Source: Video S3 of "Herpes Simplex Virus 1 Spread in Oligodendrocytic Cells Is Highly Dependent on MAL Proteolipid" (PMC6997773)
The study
The authors infect a human oligodendroglioma cell line (HOG) with herpes simplex virus 1 (HSV-1) and ask whether the membrane proteolipid MAL has any part in the viral cycle. Methods include live imaging, electron microscopy and MAL knockdown.

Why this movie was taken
It is one of three live recordings of virus and MAL in the same cells. HOG cells stably expressing MAL-diHcRed (red, exogenous MAL) were infected with HSV-1 K26GFP at an MOI of 1; green is GFP fused to the capsid protein VP26. No MAL knockdown is described for these recordings. Single panel: green and red confocal z-projection merged with the grey transmitted-light (DIC) image, 63x objective. Images were taken overnight every 15 min; recording began hours after infection (10 h in the figure legend, though another time in it suggests about 5 h). No clock or scale bar is visible in the supplied frames.

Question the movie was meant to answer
Where are the viral and MAL signals over time, in cell bodies and in the processes between cells, and does the green signal of individual cells change?

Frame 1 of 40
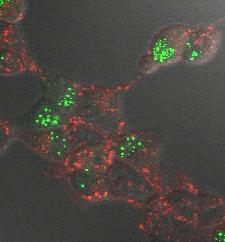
These human oligodendroglioma cells are making HSV-1 capsid protein, and most of the visible VP26 is still in what look like nuclei. VP26-GFP marks the small protein on the outer capsid surface. In HSV-1 infection generally, capsids assemble and take up DNA in the nucleus, then bud through the nuclear envelope, acquire their final membrane in the cytoplasm and leave in vesicles. MAL is a raft-associated membrane proteolipid that cycles between vesicles and the plasma membrane in other cells, so it could plausibly meet virus on this exit route. The recording can show whether the two occupy the same places, including the processes, but not whether the virus needs MAL.

Infection is unsynchronised, as expected at an MOI of 1, where some cells receive no virus at first. One cell of the rounded pair holds dozens of VP26 foci, others hold a handful or just two, and several show none. The larger foci are not single virions, and they need not be capsids: in retinal epithelial cells infected with this same K26GFP virus, bright nuclear foci proved to be amorphous aggregates without capsids, while capsids lay elsewhere in the nucleus (PMC3432071). MAL lies around these nuclear regions, in cytoplasmic puncta and along cell edges. It also dots the thin process joining the pair to the main group, where no clear VP26 signal is visible yet.

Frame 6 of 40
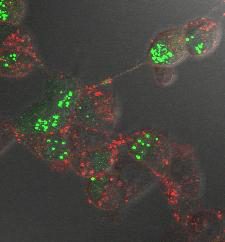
More cells enter the late phase of infection over these roughly 75 minutes. VP26 is a late protein, so its appearance means that viral gene expression in that cell is well advanced. Two central cells that showed no clear nuclear signal now have faint, finely speckled VP26 in their nuclei, one with two small foci. The cell at the left edge goes from one focus to several. Diffuse or finely grained protein probably comes first and bright foci later; whether those foci are assembly sites or clumps favoured by the GFP tag cannot be told here. These cells could be slow primary infections or newly infected by neighbours; the movie cannot yet tell which.

In the two adjoining strongly infected cells, where MAL is sparse, VP26 haze has strengthened around the nuclear foci, which could be newly made protein or unresolved capsids.

The process to the rounded pair is now thin and taut, and a mixed MAL and VP26 spot sits near its base. That hints at virus and MAL together there, but a projection cannot establish a shared vesicle.

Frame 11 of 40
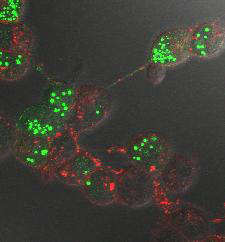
The infected cells are both making more VP26 and losing their grip on one another: total VP26 signal in view has roughly doubled since recording began. Nuclear VP26 foci have multiplied or spread apart in the second cell of the rounded pair and in the upper of the two adjoining strongly infected cells. The upper of the two lower central nuclei stays finely speckled, with one small focus now near its edge, so accumulation is slow there and differs from cell to cell.

Several cells round up, probably as infection weakens adhesion and the cytoskeleton; rounding and actin rearrangement accompany late HSV-1 infection in other cells (PMC7948757). The MAL-rich contact in the central group stretches into a strand, then breaks into separate patches.

VP26 now also reaches the processes. Mixed VP26 and MAL signal that sat at the base of the link to the rounded pair now lies farther along it, and VP26 puncta and a small swelling mark the link toward the left-hand cells. Outward transport could do this, but so could retracting cells leaving cytoplasm behind. The 15-minute interval cannot separate them.

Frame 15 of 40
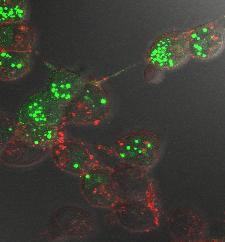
VP26 is gathering into discrete nuclear foci in the later-starting cells. In the upper of the two lower central nuclei, the small VP26 focus brightens over this hour while the fine speckle around it fades slightly. This supports the earlier guess that protein is dispersed first, then concentrates, though recruitment and new synthesis could both feed the focus, and a GFP-tagged VP26 cluster need not hold capsids. The neighbour at the base of the process gains a bright focus and fainter speckles, and another cell at the left edge, below the one noted earlier, now shows one too.

In the adjoining strongly infected cells, fine VP26 specks and haze lie outside the nuclear foci, probably including capsids that have left the nucleus. MAL remains sparse there.

Mixed VP26 and MAL signal accumulates where the process meets the central cell, so the earlier apparent outward shift was not one-way movement.

VP26-negative cells slide and regroup, and MAL collects again at a central contact, so contacts are remodelling rather than simply being lost.

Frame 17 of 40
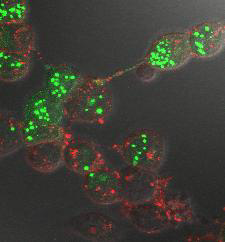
The cell at the base of the process is accumulating more nuclear VP26: over these 30 minutes its faint nuclear speckles give way to three distinct VP26 foci beside the original bright one. This fits the idea of VP26 gathering at discrete sites, with cells reaching this step at different times.

VP26 and MAL now trace the process almost to the rounded pair, with a MAL-rich swelling partway along and mixed signal still at its base. Both are probably cargo or membrane within the link, but the movie shows neither direction nor transfer, and a process moving into the imaged depth could also look more complete.

Beneath the strongly infected cells, a cell without clear VP26 rounds up abruptly in the last 15 minutes. Rounding therefore need not await visible capsid protein; early infection or loss of pull from neighbours could explain it. At the lower contact, a VP26-negative neighbour turns ragged and coarsely granular in the same step, and the MAL-rich edge beside it breaks into projections. Vigorous ruffling would look like this, but so would the start of cell collapse; either way MAL marks the disrupted membrane without visible capsid protein.

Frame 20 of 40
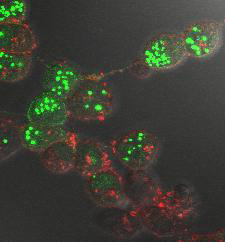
Late infection now reaches the cell margin in one strongly infected cell. Over the last 15 minutes the middle cell rounds up and VP26 outlines its edge, while its large foci stay grouped to one side in the probable nucleus. It sits between the upper strongly infected cell and a lower one that began with fewer foci. Capsids reaching the surface, or released virions stuck there, could make this rim, as could VP26-containing cytoplasm pressed outward by rounding. MAL is not evident along it.

The VP26-negative cell that rounded beneath them now has a faint nuclear haze, favouring early infection as at least part of the cause. At the left, another hazy nucleus gains a bright focus. The two lower central nuclei instead lose or dim theirs and look speckled, so gathering into foci may be reversible, unless those foci left the imaged depth.

The ragged VP26-negative cell at the lower contact shrinks into a blebbed, vacuolated mass packed with bright MAL, so it is probably dying. Nothing here shows whether infection or another stress causes this, since VP26 reports only the late phase.

Mixed VP26 and MAL signal persists at the process base, still without evidence of transfer.

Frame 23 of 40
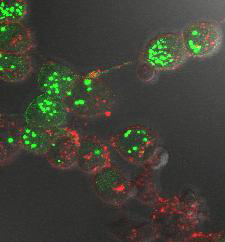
Late viral protein now gathers in the cell that rounded first. Its nuclear haze gives way to two small VP26 foci about 30 minutes after the haze was noted, which strengthens the case that it was already infected when it rounded, without proving that infection made it round. The upper of the two lower central nuclei re-forms one bright focus from speckle, while the lower stays speckled, so the earlier loss was probably temporary or a depth effect.

A second VP26-negative cell now collapses. The one between the isolated infected cell and the MAL-packed mass shrinks and, within one 15-minute step, pushes out a large clear bleb with little MAL. Such blebbing suggests that its membrane is losing support from the cortex, probably as it dies, before any VP26 is visible.

In the cell at the process base and the outer cell of the pair, separate foci shift and cluster into fewer, larger ones. They could move and merge, though nuclear rotation could bring them into line.

The mixed VP26 and MAL swelling moves outward along the process, then lies back near the base, so its net travel is small. The process now seems to stop short of the pair; it may have detached or left the imaged depth. The VP26 rim on the middle strongly infected cell persists.

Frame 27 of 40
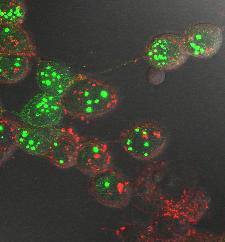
Strongly infected cells carry ever more granular VP26 outside their nuclei, while an uninfected-looking neighbour finishes dying. In the upper and middle strongly infected cells VP26 beyond the large foci becomes grainier, and specks appear at or just beyond the upper cell's margin, probably cytoplasmic capsids or virions near release. MAL remains sparse there. The VP26-negative cell that threw out a bleb is now a flat, low-contrast remnant beside a faint round outline, consistent with lysis.

The lower of the two lower central nuclei shows one bright VP26 focus again, after about 1.75 hours with speckle alone. This cannot be read as sudden condensation: in the same 15-minute step MAL brightens by about a third across the field, even in dead remnants, while VP26 in the rounded pair dims, so the imaged depth or settings probably changed. The first-rounded cell keeps its two foci.

The process reaches the pair again within 15 minutes, so its earlier gap was probably a depth effect, not detachment. Its basal swelling flattens, leaving mixed VP26 and MAL signal along the cell edge and sparse puncta in the link. Foci in the cell at its base separate again, which weakens the idea that they had merged.

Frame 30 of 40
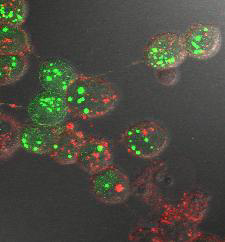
VP26 now appears to occupy more of the cytoplasm as the strongly infected cells finish rounding. The middle one draws in its pointed side, while the upper one briefly extends a VP26-speckled lobe toward the process base, then rounds. Both now carry fine VP26 along their margins, consistent with capsids or virions near the surface, though release is not visible. In the rounded pair, small VP26 specks and MAL puncta now intermingle outside the large foci, so the two could share a compartment there, but a projection cannot show it and part of the change may be a new imaged depth.

Beside the middle cell, a thin strand bearing a MAL bead is exposed, perhaps a retraction fibre. At the base of the long process, the swelling becomes mostly MAL, then flattens; the link beyond fades to a barely visible line rather than clearly breaking.

The foci in that basal cell shift together, suggesting nuclear movement rather than independent travel. The lower central nucleus keeps its speckle and a smaller focus, so its VP26 is only partly gathered, while MAL beside it compacts into one cluster, probably a perinuclear membrane compartment.

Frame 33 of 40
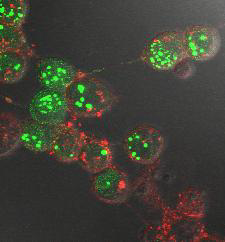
Viral capsid protein is now clearest where strongly infected cells touch MAL-rich neighbours. Fine VP26 specks mix with MAL in a line between the upper infected cell and the cell at the process base, and in an arc around the first-rounded cell. Both persist throughout this interval. Virions collecting at contacts would look like this, as HSV-1 particles do by repeated local exocytosis in other cell types (PMC10883806), but so would a VP26-rich edge overlapping a MAL-rich one in projection.

The long process carries mixed puncta along most of its length, then mainly a VP26-speckled segment near its MAL-rich base, with a gap beyond. The MAL bead on the left-hand strand now appears mixed too. Neither shows transfer.

Foci in the basal cell regroup around a nearly stationary large one, so the earlier idea of the nucleus moving as a unit looks incomplete. The isolated infected cell draws in its pointed side and rounds. The lower MAL-rich group still lacks clear VP26, but part of it is the remnant of cells that collapsed earlier, so it says little about whether MAL-rich cells resist infection.

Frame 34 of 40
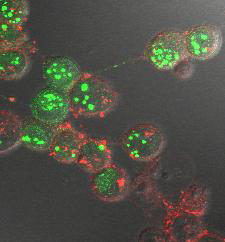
Capsid protein in the long process now lies farther toward the rounded pair. The VP26-speckled segment that sat just beyond the MAL-rich base is replaced by a few bright puncta near mid-link, leaving a faint or empty stretch behind, while the pair's end of the process carries mostly MAL. This fits outward transport, but earlier back-and-forth shifts, the 15-minute gap and changing depth prevent calling it directed travel, and no transfer is seen. VP26 and MAL do not stay together everywhere: the bead left of the infected cells, mixed before, now looks mainly MAL.

The lower central nucleus loses its small focus but keeps a bright, fine grain. In other cells infected with GFP-VP26 virus, grain filling the nucleus marks many separate capsids, and large foci are aggregates (PMC3432071), so losing the focus need not mean less assembly; the focus may also have left the imaged depth. In the basal cell, clustered foci separate around the large one, so closeness there need not mean fusion.

The mixed signal between the upper infected and basal cells, and in the arc on the first-rounded cell, persists. A VP26 focus reappears in the left-edge MAL-rich cell, where one had been visible until about an hour earlier, so drift or depth probably hid it.

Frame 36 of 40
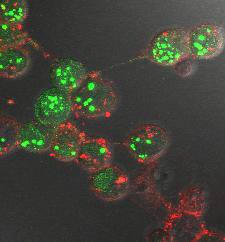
Infected cells are still linked by thin processes carrying both VP26 and MAL, even after rounding; thin membrane protrusions also accompany rounding in late HSV-1 infection of other cells (PMC7948757). In the long process, the bright mid-link VP26 puncta fade to a faint line, then mixed VP26 and MAL signal lies beside the rounded pair. This could be continued movement toward the pair, but mixed signal lay at that end about an hour earlier too, individual puncta cannot be followed across 15-minute gaps, and entry into the pair is not seen.

The left-hand group is again joined to the upper strongly infected cell, as it was early in the recording. MAL marks the strand within one step, and mixed signal appears along it by the next, with a MAL bead at its far end. This could be regrowth, or an old contact stretched and brought back into view. A thin thread still joins the isolated cell to the central group, so that cell is not fully detached, as its rounding suggested.

The left-edge cell keeps a VP26 focus, supporting true infection. The lower central nucleus stays finely grained beside its compact MAL cluster, without a bright focus. In the first-rounded cell, fine VP26 grain builds up between its two foci, so viral protein is still accumulating there.

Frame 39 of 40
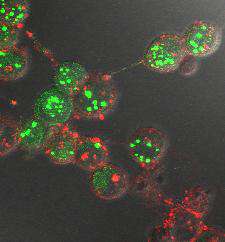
The first-rounded cell is filling its probable nucleus with fine VP26: grain that was sparse around its two foci about an hour ago now forms a dense patch in the cell's lower half. Most of its new capsid protein is therefore outside the foci, as expected if many separate capsids are forming, although free protein would look similar.

In the lowest of the three strongly infected cells, a row of foci opens into a ring around a dark centre, then becomes a line within one step as the cell loses its round outline and sends out a hazy extension. The fast change suggests nuclear deformation or rotation rather than new assembly. In the isolated cell, about eight foci still ring a dark centre, which may be a viral replication compartment or nucleolus.

The nearer cell of the pair draws in its tapered base and rounds, yet the long process stays attached and taut. Fine VP26 and MAL now spread along most of it, while the bead at its far base is mainly MAL; no steady movement toward the pair is evident. The left-hand strand also persists and gains MAL beads, with sparse mixed specks.

The left-edge VP26 focus disappears, probably through depth or drift, and the lower central nucleus remains finely grained. The lower MAL-rich group still lacks clear VP26, although its continuous MAL contact breaks into puncta.

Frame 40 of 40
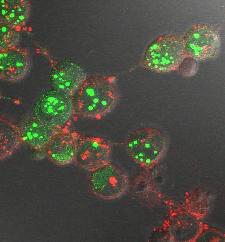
Infected cells end the recording still linked and at very different stages of infection. In the lowest strongly infected cell, the line of VP26 foci opens into a cluster within 15 minutes, and a hazy bleb bulges beneath it. Such quick regrouping fits nuclear rotation or deformation better than new assembly, and the bleb suggests that this cell's surface is becoming unstable. The first-rounded cell keeps its dense patch of fine VP26, the isolated cell keeps its ring of foci, and the lower central nucleus is still finely grained beside its MAL cluster.

The links look less continuous. The long process shows only a faint stretch near the pair, with a gap before its MAL bead, and the left-hand strand is interrupted. Either could have broken or changed depth; earlier gaps closed within 15 minutes, which favours caution. The upper infected and basal cells separate slightly, and the mixed VP26 and MAL signal between them shrinks, so it depends partly on close contact or overlap.

The lower MAL-rich group, partly remnants of collapsed cells, still lacks clear VP26. Overall, virus and MAL repeatedly appear together in processes and contacts, but transfer was never seen, and MAL's necessity was not tested here.

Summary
HSV-1 assembles capsids in nuclei; VP26-GFP marks capsid protein while MAL-diHcRed marks cytoplasmic vesicles and cell edges. Times are from recording start, at 15 min per frame. At 0 h, infection is uneven: some probable nuclei hold dozens of VP26 foci, others few or none. Total VP26 signal rises about threefold by 5 h, then levels off. More nuclei gain faint speckle by 1.25 h, and several gather VP26 into bright foci between 2.5 and 5.25 h. With this virus such foci may be tag-favoured aggregates rather than capsid assembly sites (PMC3432071). Cells meanwhile round and rearrange their contacts, probably as infection weakens adhesion and the cytoskeleton. VP26 reaches the processes by 2.5 h and one cell's margin by 4.75 h. From 4 h, at least two VP26-negative cells become ragged or blebbed and collapse, one to a flat remnant by 6 to 6.5 h. By 7.25 h, two strongly infected cells carry fine VP26 in the cytoplasm and along their edges, consistent with capsids or virions near exit. Thin links persist after rounding but look discontinuous by 9.75 h. One nucleus ends finely grained, another cell builds a dense fine VP26 patch after 8.5 h, and the lower MAL-rich group, partly dead remnants, lacks clear VP26.

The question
The movie answers this partly. Individual cells clearly change: VP26 appears, multiplies or gathers in nuclei, then extends to the cytoplasm and margins in some cells (frames 1, 15, 20, 22, 27, 30, 39). MAL stays mainly in cytoplasmic puncta, perinuclear clusters, edges and contacts; its field-wide brightening at frame 27 is an imaging change, so MAL levels before and after cannot be compared directly. Both signals occur in processes, mixed or neighbouring (frames 11, 15, 17, 27, 33, 36, 39), though some stretches carry mostly one. Signal in the long process shifts toward the rounded pair at frame 34, but back-and-forth changes, depth and 15-minute gaps hide direction. Shared vesicles and transfer between cells are not demonstrated, and whether the virus needs MAL is not tested.

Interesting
1. Bright VP26 foci may come and go while fine nuclear VP26 persists. The lower central nucleus has a focus until 4.5 h, speckle alone from 4.75 to 6.25 h, a focus from 6.5 to 8 h and grain again from 8.25 h. If foci are aggregates and grain is capsids, the grainy nucleus may be the more productive state. Confidence is low: foci can leave the imaged depth, and the return at 6.5 h coincides with the imaging change. Fast full-volume imaging with photobleaching, a viral DNA marker and correlative electron microscopy would test this.

2. One cell rounded about 4 h in, before visible VP26, then gained haze (4.75 h) and foci (5.25 h), while other VP26-negative cells nearby collapsed without ever showing VP26. Early viral proteins may trigger rounding or death; confidence is moderate for the order, low for the cause, since neighbours also retracted and stress or light damage could kill cells. An immediate-early reporter, with mock infection and blocked late expression, would separate these.

3. Strongly infected cells with sparse MAL still show abundant peripheral VP26, so abundant exogenous MAL may not be needed to get there. Confidence in the pattern is fairly high, in the meaning low: endogenous MAL is unseen, and infection could reduce MAL; the lowest of the three strongly infected cells carries many MAL puncta at first and few after 4.5 h. Sorting cells by MAL level before infection and measuring total MAL and released virus would test it.

